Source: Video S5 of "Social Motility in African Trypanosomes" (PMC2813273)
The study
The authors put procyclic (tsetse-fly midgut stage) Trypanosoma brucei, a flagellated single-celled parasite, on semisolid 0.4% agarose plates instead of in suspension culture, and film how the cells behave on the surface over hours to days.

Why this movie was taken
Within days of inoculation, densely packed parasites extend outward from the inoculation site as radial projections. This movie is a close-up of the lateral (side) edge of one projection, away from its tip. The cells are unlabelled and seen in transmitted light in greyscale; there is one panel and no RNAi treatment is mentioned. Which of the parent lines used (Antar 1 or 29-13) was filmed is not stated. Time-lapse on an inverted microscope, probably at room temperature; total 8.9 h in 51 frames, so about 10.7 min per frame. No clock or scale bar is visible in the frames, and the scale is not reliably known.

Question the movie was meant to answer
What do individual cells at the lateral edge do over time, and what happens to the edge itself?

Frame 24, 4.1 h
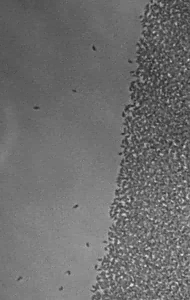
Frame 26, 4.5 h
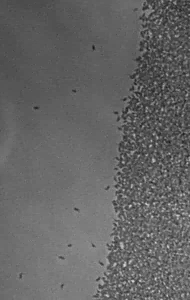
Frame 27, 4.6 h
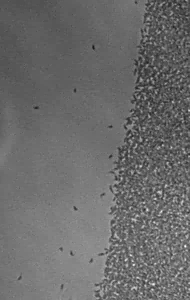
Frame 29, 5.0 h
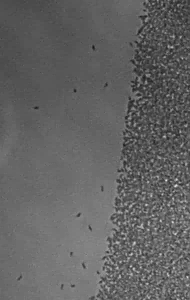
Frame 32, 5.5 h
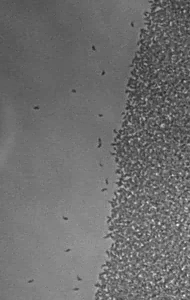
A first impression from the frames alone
Parasites that have stopped build up outside the flank, so the steady cell count may hide a slow one-way loss. Seen: if an unchanged position means the same cell, about six of the roughly eleven separate cells at the end have held one spot for a long time. Two upper loners have stayed since about 3.6-3.7 h, a third since about 6.2 h, a lower-middle one since about 6.4 h, and the outermost lower one and one just off the middle flank since about 7.1 h. Early on, only one or two cells were this fixed. Inference: two populations may share the open surface. One shuttles out and back, and the other stops and rarely returns. The near-constant total then would not prove balanced exchange, because the mobile fraction shrinks as stopped cells collect. This qualifies the summary's statement that scouts do not accumulate steadily. Thin liquid, flagellar arrest, adhesion, a life-cycle change or death could stop them.

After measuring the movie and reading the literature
Stray trypanosomes park for hours outside the colony
Some trypanosomes that wander off the side of a colony sit in one spot for two hours or more; 4 of 21 such cells were seen to move again, and on older stretches of edge their number did not keep growing.

What could not be tested comes first: why the cells stop, and whether they are alive. There is no flagellar imaging, dye or wetting control.

The parked cells are real, six of six. They hold sub-pixel positions at sites that were empty before a cell arrived, far beyond chance. Parked cells per frame rise from 2.5 to 6.2.

The reading built on them is partly right. Its premise, a near-constant total, fails: loners roughly double, then level off, and mobile cells do not decline. Nor is stopping final. One cell parked for 2.4 h, moved further out and parked again; another parked for 3.7 h, hopped 14 px and parked again, becoming the 'third upper loner'.

This movie proved to be an exact crop of Video S4, frames 79-129. The rest of Video S4 therefore offers other cells on the same projection. There, 15 stays lasted at least 2 h. Six seemed to end, but image strips show four of these cells still in place as the edge reached them; two really left. In all, 4 of 21 long stays were seen to restart. Release falls from 2.83/h in the first hour to about 0.1/h after two hours. So 'rarely restarts' survives, while 'one-way' does not.

Continuing accumulation is not supported. On an older stretch of Video S4, total and parked loners stay flat for about 12 h. The tip had passed the filmed stretch only hours earlier, so its rise is best read as a young flank filling up. That is inference, and balanced stopping and overtaking by the edge could also keep the count flat.

One of my own claims failed. Stillness seemed to rise with distance from the edge, but without three upper cells it is 0.25, 0.41 and 0.32. Some visitors 40-60 px out probably returned. Among stray cells in Video S1 hour-long parking is common, without a clear restart.

The paper reports only movement out and back. Its Fig. S2C, which matches frame 51 by eye, arrows eight cells as moving freely; six of them are parked. Fig. 3 has no loner data. The nearest opened work, PMC7987620, describes stops at the projection border followed by return. What is left as new is hours-long parking away from the colony, in one projection. Second-scale imaging with a viability dye and local rewetting would decide the cause.

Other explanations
1. Permanent stopping in most parked cells (death or attachment), with a few that restart: 0.25. For: 17 of 21 not seen to restart. Against: restarts after 2.3-3.7 h; one cell with an angle SD of only 4 degrees for 2.4 h left, the stillest end cell being 2.3 degrees. No viability test exists.
2. Steady one-way loss that keeps accumulating: 0.1. Against: flat far count here after frame 22, and flat older strip in Video S4. For: parked number rises through this movie.
3. One population with one release rate: 0.05. Against: 2.83/h falling to about 0.1/h; not fitted formally, and short 'ends' include small shifts and missed detections.
4. Different cells in turn at a spot, or debris: <0.05. Against: sub-pixel position, steady pose, cells seen to arrive and leave; 10.7-min sampling cannot formally exclude it.

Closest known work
Nearest: PMC7987620 (opened by keyword): single-cell tracking in projections; cells make intermediate stops of varying length at the border, then return inward. Same: motile procyclic cells pause and restart. New here: cells detached from the colony, parked for hours, few seen to restart; its recording is 15 min.
PMC2813273 (opened): same movie, out-and-back movement only.
PMC13489481, PMC7426175, PMC4683075, PMC4214818 (opened by keyword): nothing on parked outsiders in the passages read.
PMC7326100 (abstract only): jammed swarm bacteria escape by reversing; loose analogue.

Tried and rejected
Distance-dependent parking: rejected after leaving out three cells. 'Far cells do not return': narrowed; the three upper residents stayed, but visitors at about 42 px (gone from the far zone by frame 46) and about 60 px (frames 34-37, then gone) probably went back. Earlier claim that no other movie shows a lateral edge: wrong, Video S4 does. First Video S4 pass included dust and debris sites; its 81 stays and 13 hops were not used, and its template match failed because the scales and offset were wrong. Six apparent releases in Video S4 reduced to two after viewing strips. First edge mask failed. Two scripts gave no output. Long-range linking swapped identities. The restart of the cell first parked at (95,69) is short (5 frames) and not counted among the 21. Pose stillness as a death test: rejected. The S1 decline in parked cells: not usable.

